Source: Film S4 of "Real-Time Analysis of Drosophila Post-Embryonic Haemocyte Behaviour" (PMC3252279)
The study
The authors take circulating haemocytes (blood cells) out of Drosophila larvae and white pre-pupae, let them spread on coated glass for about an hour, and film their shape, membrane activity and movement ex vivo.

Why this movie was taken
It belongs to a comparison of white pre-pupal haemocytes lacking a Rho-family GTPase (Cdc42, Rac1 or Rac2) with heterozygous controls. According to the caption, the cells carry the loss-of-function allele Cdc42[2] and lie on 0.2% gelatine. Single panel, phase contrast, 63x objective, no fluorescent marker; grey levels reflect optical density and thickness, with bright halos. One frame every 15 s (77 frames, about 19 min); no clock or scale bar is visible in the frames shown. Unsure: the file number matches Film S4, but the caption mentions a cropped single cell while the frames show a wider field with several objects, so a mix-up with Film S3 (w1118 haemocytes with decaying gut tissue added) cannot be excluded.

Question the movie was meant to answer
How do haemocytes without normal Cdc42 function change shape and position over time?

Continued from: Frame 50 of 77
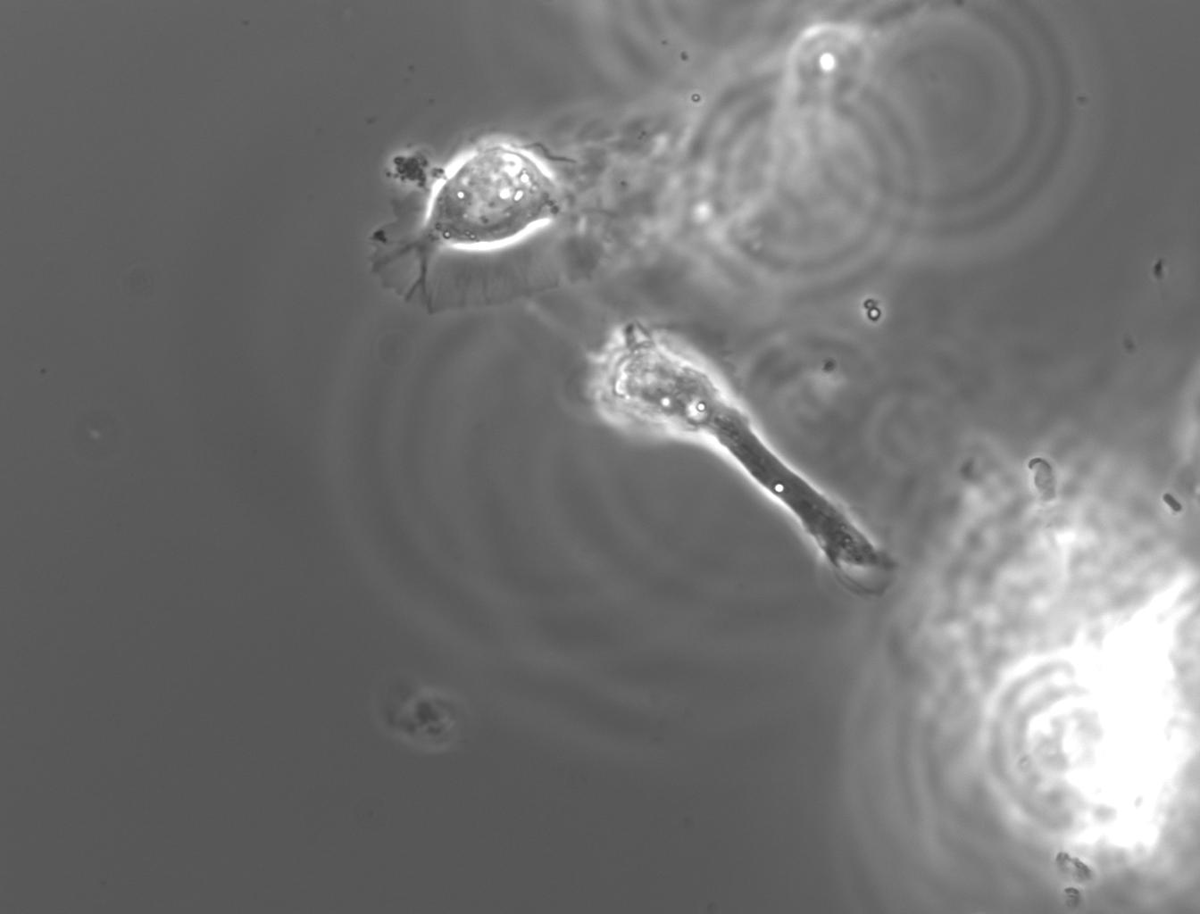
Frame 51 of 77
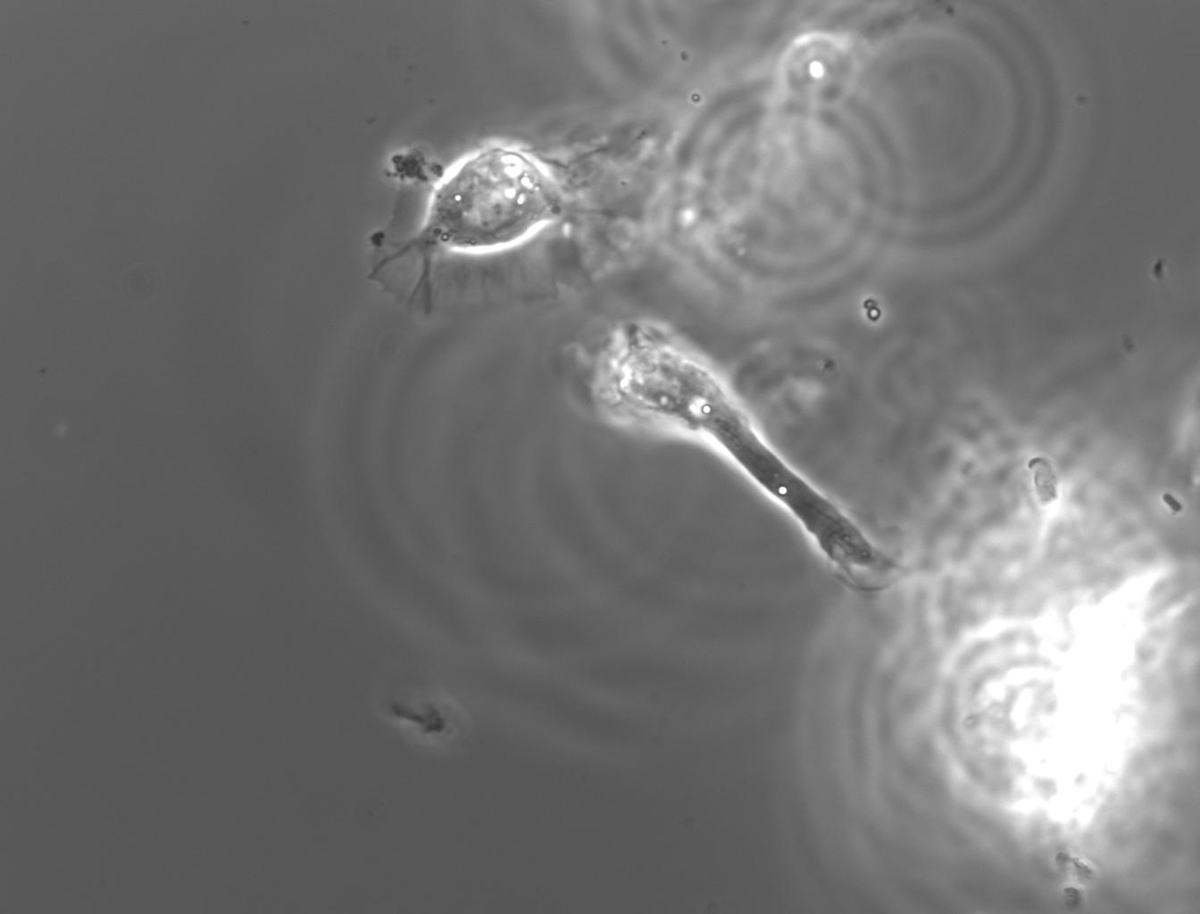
The elongated haemocyte keeps its far tip anchored while the folded flap there partly opens again. The single curled edge becomes a looser set of thin arcs around the bright pocket, and the tip draws out into a fine point, with a faint wisp on the opposite flank. Nothing has sealed into a vesicle, which favours an unstable, ruffling sheet over a macropinocytic cup so far. Actin turnover probably keeps remodelling the sheet without giving it lasting grip.

The vesicles at the neck and in the stalk shift slightly toward that tip, so cytoplasm may still be draining from the tall end. That end puts out a blurred, out-of-plane flap toward its neighbour, so it is not simply retracting.

The neighbour's sheet becomes fainter and its edge draws in slightly, while straight strands now stand out on its side facing the first granular mass. These may be its own spikes or fibres of the mass.

The second mass drifts closer still, its blur now reaching the far tip, but contact cannot be judged.

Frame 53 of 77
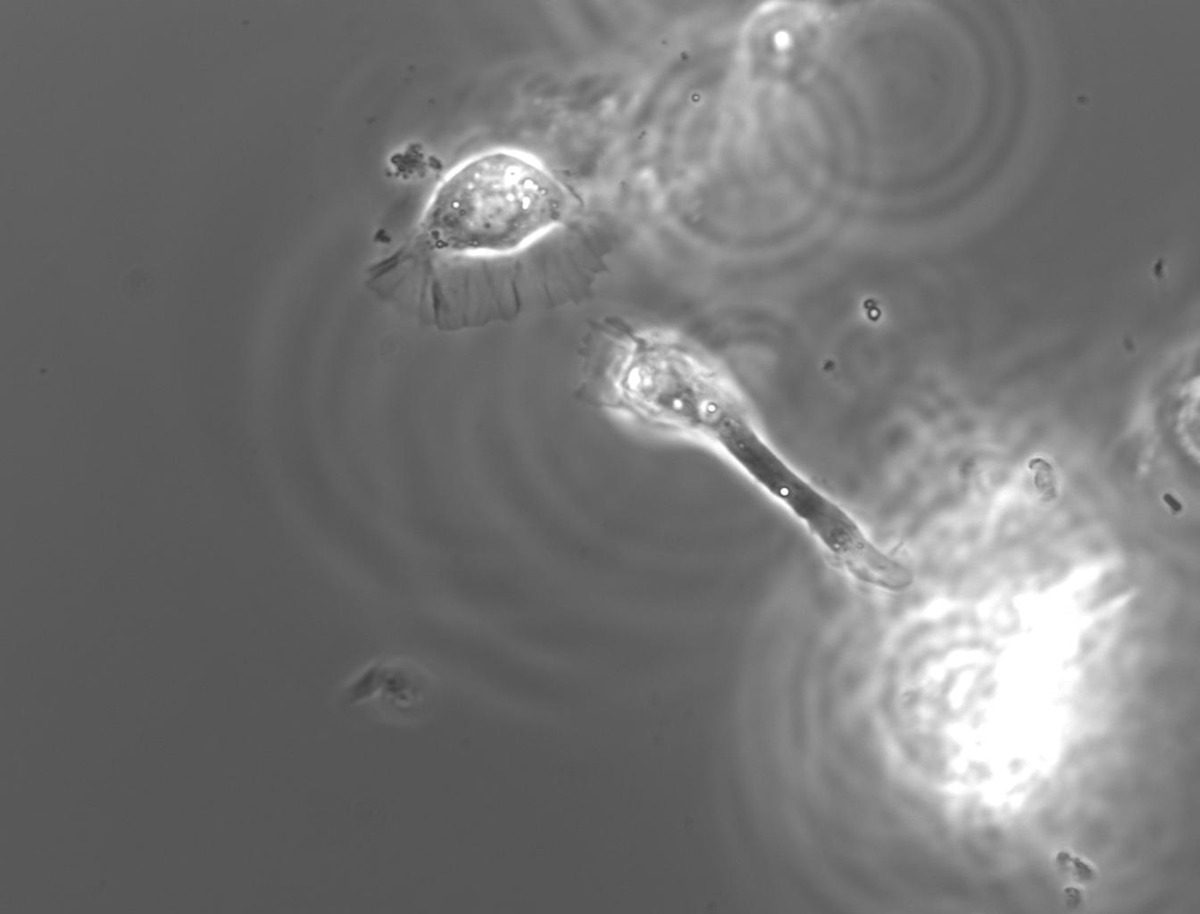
The elongated haemocyte now protrudes from both ends at once. At the far end, the loose arcs lengthen and then open within 30 s into a pale, blunt tongue just beyond the dark granular cytoplasm, with a fine spike beside it. The folded sheet has probably unrolled as actin assembly pushed its edge outward. This further weakens the macropinocytic cup idea.

At the tall end, the blurred flap resolves into a flat, ragged-edged lamella facing the neighbour, probably by settling onto the glass, though slightly sharper focus may exaggerate this. Vesicles barely move, so protrusion still does not carry the body.

The neighbour reverses its small withdrawal, pushing its ribbed sheet outward mostly in the last 15 s. Midway, a straight dark strand runs from the cell's corner to the outer corner of the sheet, and lamella fills in beside it, so at least that strand was probably the neighbour's own actin bundle or fold rather than a fibre of the first mass. Both cells extend toward the gap, which again argues against lasting contact inhibition, but they do not visibly touch.

The second mass drifts nearer the new tongue; attraction or contact remains unproven.

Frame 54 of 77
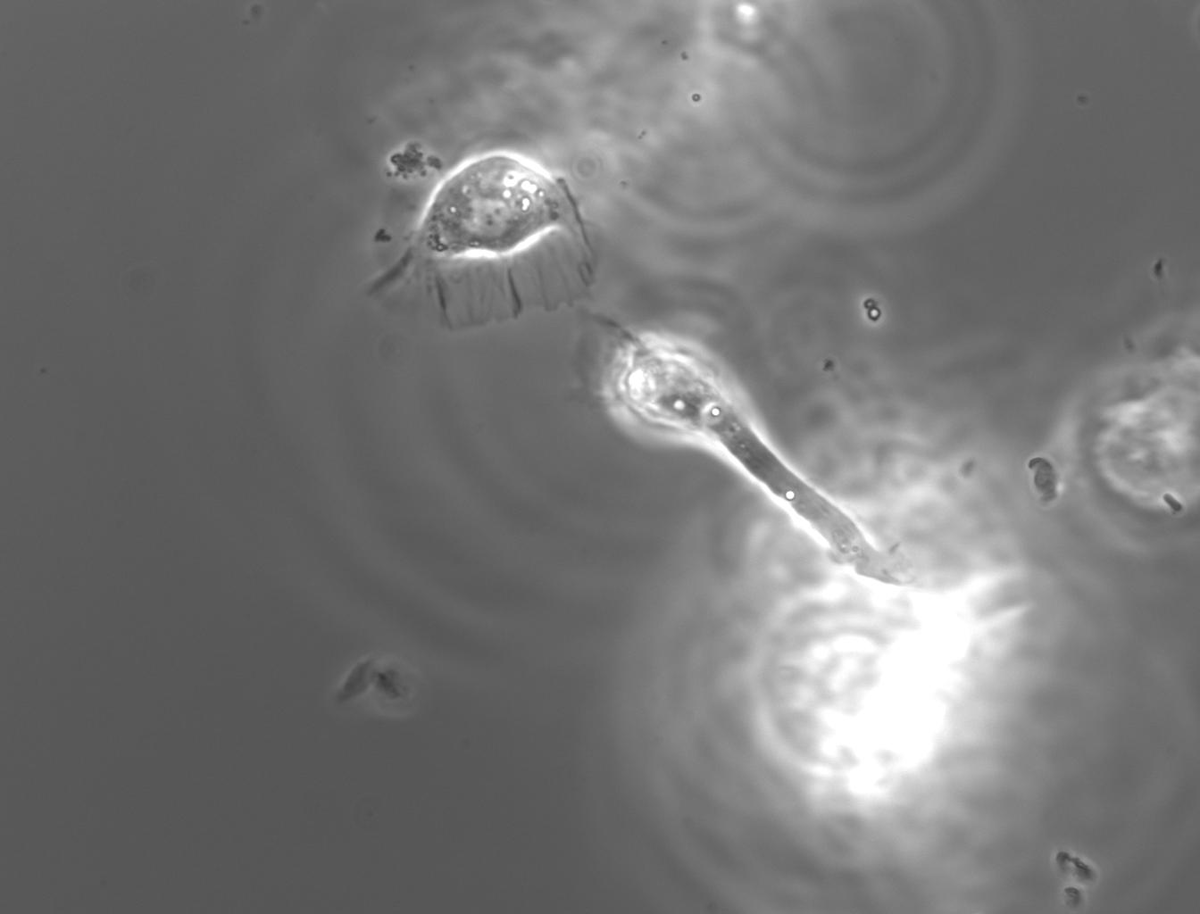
The elongated haemocyte loses its short-lived lamella toward the neighbour while its far end stays spread. Within 15 s the flat sheet on the tall end fades to a dark spike and blurred remnants, and the halo strengthens around a rounder margin. The sheet probably lifted or folded back because its adhesions were too weak, so the settling onto glass I suggested earlier did not last, if it occurred.

The stalk vesicle shifts slightly toward the far tip, where the tongue loses its blunt outline and becomes a flatter, angular sheet behind which the stalk looks paler. Cytoplasm may be flowing and thinning into this end, favouring it as the front for now, but glare from the second mass hides its leading edge.

The neighbour keeps its ribbed front edge, but the sheet's side facing the first mass draws into a straight, dark fold.

All the floating masses, including one newly entering, shift broadly the same way, supporting fluid drift over attraction.

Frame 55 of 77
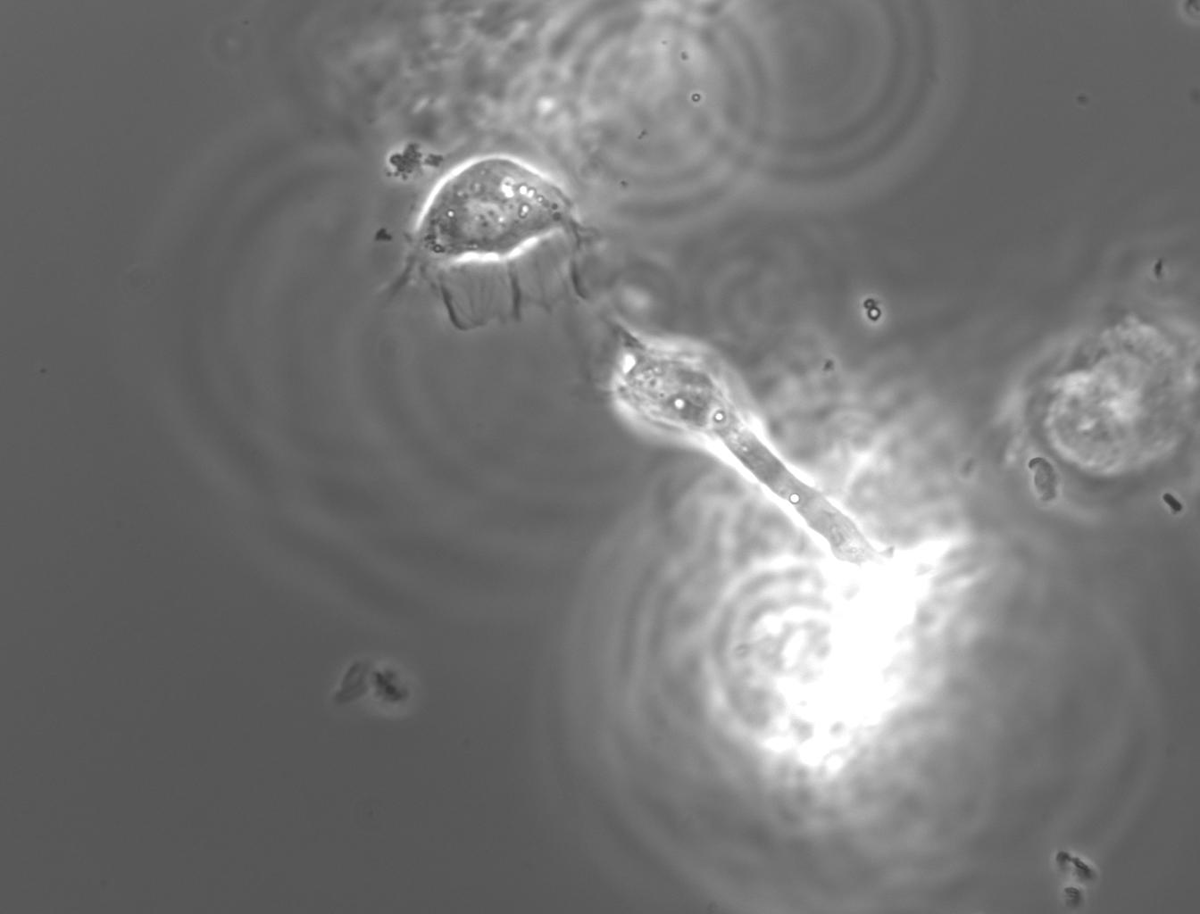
The elongated haemocyte's far end can no longer be judged, because glare from the second mass now overlies the tip and the area just beyond it. The angular sheet cannot be followed; only a blunt stalk end and one short, dark spike remain visible. The sheet may have folded back or may simply be masked, so my suggestion that this end was becoming the front is untested. The stalk and neck vesicles still creep toward it, so cytoplasm keeps shifting that way. The stalk's paleness may be glare rather than thinning.

The tall end loses some of its bright, rounded halo and its granules become clearer, suggesting it relaxes and flattens slightly, while a dark spike still points toward the neighbour.

The neighbour's sheet holds its forward reach but folds at its sides: the straight fold breaks into a short, bent strand and the opposite corner darkens, probably where adhesion is weak. Its body draws to a point beside the bent strand, suggesting local tension. The masses keep drifting together, so flow remains a possible influence.

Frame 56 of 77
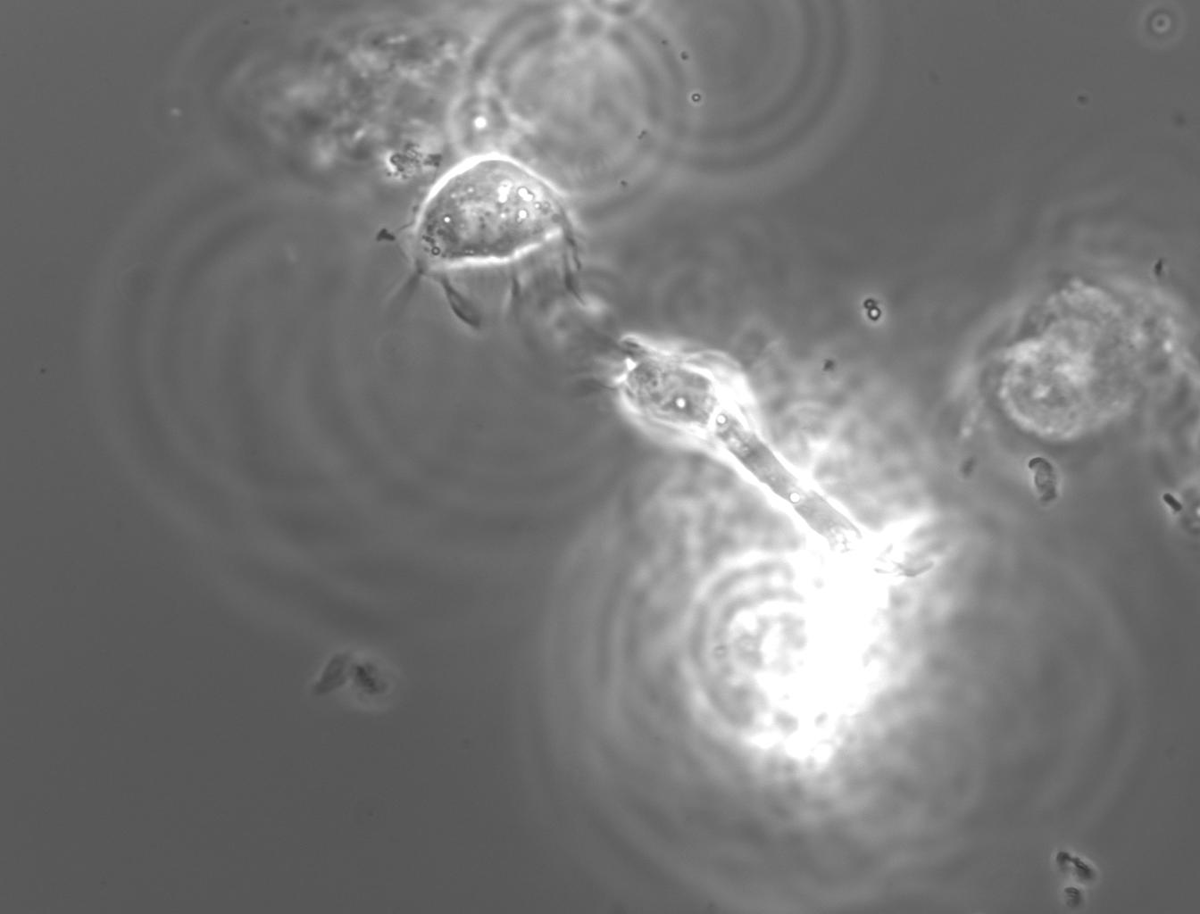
The neighbour loses most of its broad sheet toward the elongated haemocyte. Within 15 s the pale, ribbed lamella between the spikes disappears, leaving a thick, dark flap and a few separate strands below a smooth, brightly haloed cell edge. The sheet probably lost adhesion between its stiffer actin ribs and folded onto them, so the strands may be retraction fibres or rolled membrane. The body stays in place, so this is a failed protrusion rather than retreat.

The elongated cell remains active at both ends. Beyond its far tip, a streaked, thin frond with fine spikes now emerges from the glare, so the loss of spread I suggested there was at least partly masking or was quickly reversed. The tall end sends blurred flaps and faint strands toward the neighbour, while bright folds appear along its flank. The neck and stalk vesicles barely move, so the earlier creep has nearly paused.

No contact is visible across the gap, so touch cannot explain the neighbour's collapse; the masses still drift together, leaving flow possible.

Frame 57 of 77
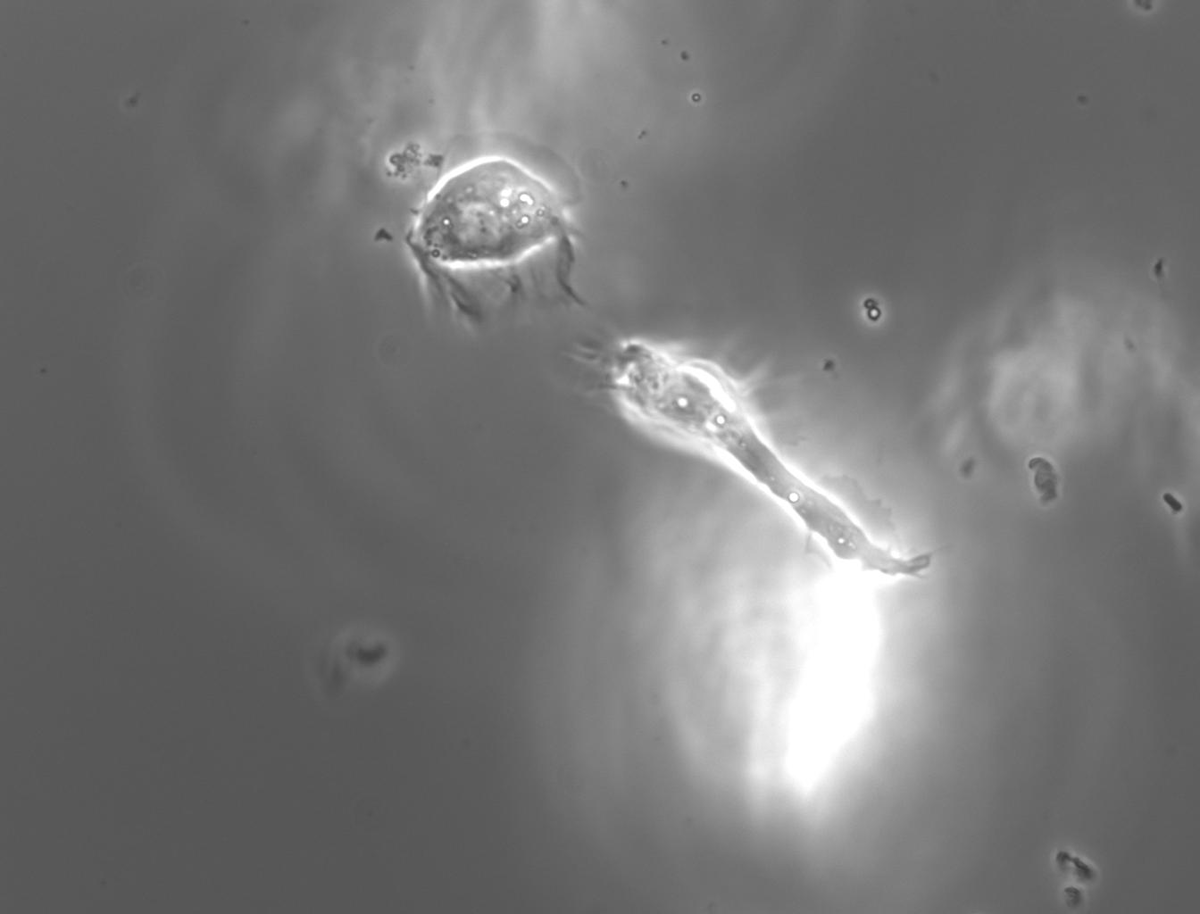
The elongated haemocyte has kept its far end attached and spread. As the glare of the second mass thins, that end appears as a continuous stalk, with its own small vesicle, running into a narrow, forked tip. A very thin lamella with a scalloped edge lies along one flank and a small triangular spike on the other. The collapse I suggested two frames ago was therefore probably mostly masking, as was the stalk's paleness. Actin is probably still building sheet along the flank, though it may have formed earlier, unseen. The neck and stalk vesicles stay put, so cytoplasmic flow has paused. At the tall end, the blurred flaps thin to fine spikes toward the neighbour and along one flank.

The neighbour's folded flap frays into strands that remain attached, consistent with retraction fibres, while a faint lamella shows on its opposite side, perhaps hidden before.

All the masses smear into streaks while settled debris stays sharp, suggesting a sudden fluid movement; both cells hold their ground through it, so their main adhesions are firm.

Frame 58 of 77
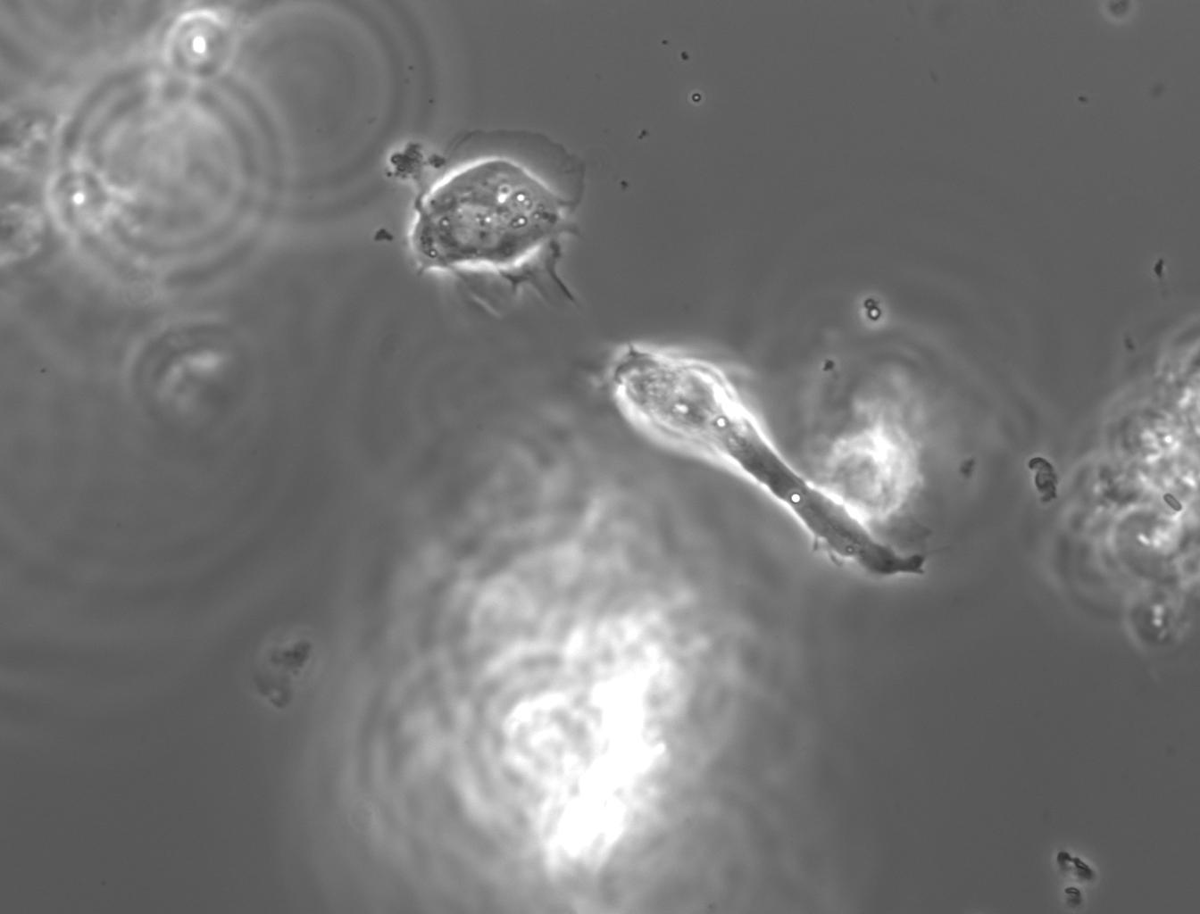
The neighbour now has its widest spread on the side facing away from the elongated haemocyte. There a broad, flat lamella with a scalloped edge stands out clearly, while the dark folded flap toward the elongated cell has thinned to a few strands, probably as folded membrane is drawn back into the cell. This resembles a switch of front, but the sheet was already faintly present under the glare, so much of its apparent growth is unveiling. The body shows little net movement.

The elongated cell withdraws most of its fine spikes at the tall end, leaving a smoother margin. Its forked far tip becomes slightly blunter but stays attached, and two short spikes mark one flank. The other flank's lamella is partly hidden by a mass beside the stalk. Vesicles barely shift.

The masses have rearranged abruptly, yet the stalk does not bend, reinforcing firm anchorage. One at the field's edge contains rounded, refractile bodies, consistent with a fragment of dead tissue, a natural target for these phagocytes.

